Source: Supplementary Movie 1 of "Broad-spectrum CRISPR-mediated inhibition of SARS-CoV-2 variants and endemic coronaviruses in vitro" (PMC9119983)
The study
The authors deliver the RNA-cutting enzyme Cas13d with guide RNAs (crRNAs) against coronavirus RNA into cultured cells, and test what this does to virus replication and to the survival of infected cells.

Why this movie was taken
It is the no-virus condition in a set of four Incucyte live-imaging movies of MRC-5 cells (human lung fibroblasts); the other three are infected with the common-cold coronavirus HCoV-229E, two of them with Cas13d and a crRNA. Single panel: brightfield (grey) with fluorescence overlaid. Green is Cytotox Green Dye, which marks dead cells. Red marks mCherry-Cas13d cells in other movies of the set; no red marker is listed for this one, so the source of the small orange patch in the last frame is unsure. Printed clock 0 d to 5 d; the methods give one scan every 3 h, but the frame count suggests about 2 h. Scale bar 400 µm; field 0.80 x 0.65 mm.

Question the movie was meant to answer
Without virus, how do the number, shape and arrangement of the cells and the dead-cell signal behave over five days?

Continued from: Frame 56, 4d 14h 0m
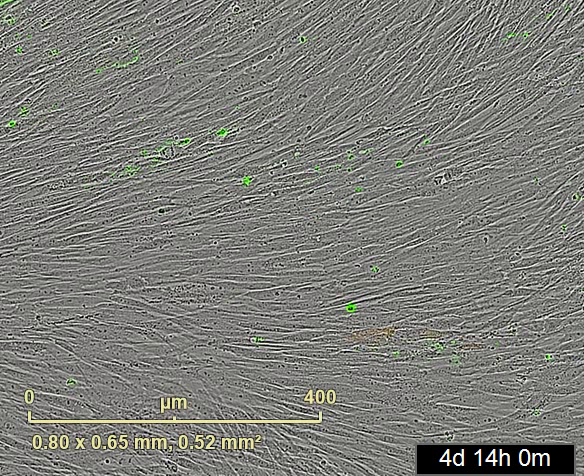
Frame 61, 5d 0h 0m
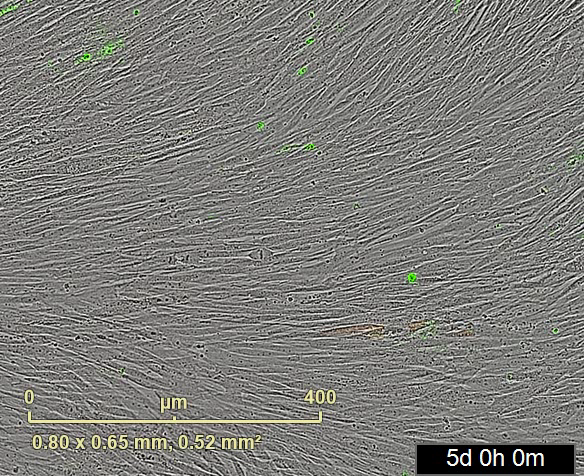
The fibroblasts end day five as a sealed, aligned layer in which cells still move, die singly and divide. At 20 h a lens-shaped, dye-negative cell left of centre holds a dark internal bar and a round cell stands at right. At 5 d one lens-shaped cell has a bar across its long axis, probably a metaphase plate, and near it two parallel bars lie about 25 µm apart, probably chromosome sets separating in late mitosis. Crowding has therefore made division sparse without ending it.

The dye-positive central body drifts little until 18 h, then moves about 100 µm along and across the layer by 22 h, before slowing again. The punctate streak a few tens of micrometres away hardly shifts over the same hours, so the body probably rides on a moving cell or rolls over the layer. Granules from the fragmented strand at upper left largely vanish, probably dispersed, engulfed or degraded. Nearer the top, another patch brightens to 20 h and then contracts, probably a further isolated death.

The upper punctate patch narrows into a spindle, with smaller pieces beside it, as if held in elongated cells. Its emission outside the dye's channel is steady, which fits lipofuscin-like autofluorescence, but its source remains unproven. Without virus, growth and alignment outpace sporadic membrane failure.

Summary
MRC-5 fibroblasts crawl by actin-driven adhesion and contraction, divide, and align along their neighbours. With no virus, they turned a sparse, uneven culture at 0 d into linked strands by 16 h, and into a partly aligned network by about 1 d 16 h. One spread cell was replaced by a cleaving dumbbell at 4 h and a two-lobed respreading body at 6 h. From about 1 d to 3 d 6 h, dye-negative cells repeatedly rounded up and gave way to spread cells, often within one or two scans. Chromosome-like bars at 3 d 6 h and 5 d support asynchronous mitosis, though no daughter was tracked for long. Between about 2 d 6 h and 3 d 6 h, cells opened smooth, concave-edged gaps and closed them within hours, probably a shifting balance between actomyosin tension and spreading. By 3 d 22 h the sheet was sealed and rounding was sparse, as expected when crowding slows division, but it continued to 5 d. Dye-marked membrane failure stayed scattered. Bright signal rose about tenfold to a peak near 2 d 6 h, held until about 2 d 20 h, fell about 14-fold by 3 d 20 h, then rose slightly with isolated deaths after 4 d 8 h. The loss was probably engulfment, degradation or detachment, since one corpse stayed bright throughout.

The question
Without virus, the fibroblasts increase greatly in number, change from mixed broad, granular and bipolar shapes to slender spindles, and pack into an aligned, continuous layer. The frames at 0 d, 2 d, 2 d 20 h and 5 d show this clearly. Dead-cell signal rises, plateaus and falls without ever spreading as a wave, and is sparse at 5 d. In the infected movie without Cas13d, the sheet instead breaks into dye-positive clumps from about 3 d, with roughly 25 times the bright dye area of this one at 5 d, so the background here is small by comparison. Death is answered only partly: corpses move and disappear, some puncta are partly autofluorescent, and detached cells go uncounted, so signal is not cumulative death. One field without cell counts gives no rates.

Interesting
First, broad cells with unlabelled nuclei carried fine puncta for days while moving (1 d 10 h onward). Emission outside the dye's channel stayed steady in the lower cell's material from 1 d 18 h to 5 d, while its dye-channel signal faded several-fold, suggesting dye-labelled debris beside lipofuscin-like pigment. Confidence is moderate for vesicular material in living cells and low for ageing; dye-free spectral imaging, LysoTracker and senescence markers would test it.

Second, one dye-positive body moved about 120 µm leftward (3 d 6–14 h), then rightward (about 75 µm at 4 d 4–12 h, 100 µm at 18–22 h), with pauses. Nearby punctate material did not follow, so single cells probably carry it within a confluent layer, rather than the layer sliding as a whole. Confidence is high for movement and moderate for cause, since the body could roll over the layer; nuclear tracking with inert beads would separate these.

Third, smooth-edged gaps reopened and closed before confluence without dye-positive borders, suggesting that contractility reshapes the network without killing cells. Confidence is moderate; traction-force microscopy and low-dose blebbistatin, which should reduce gap opening, would test it.

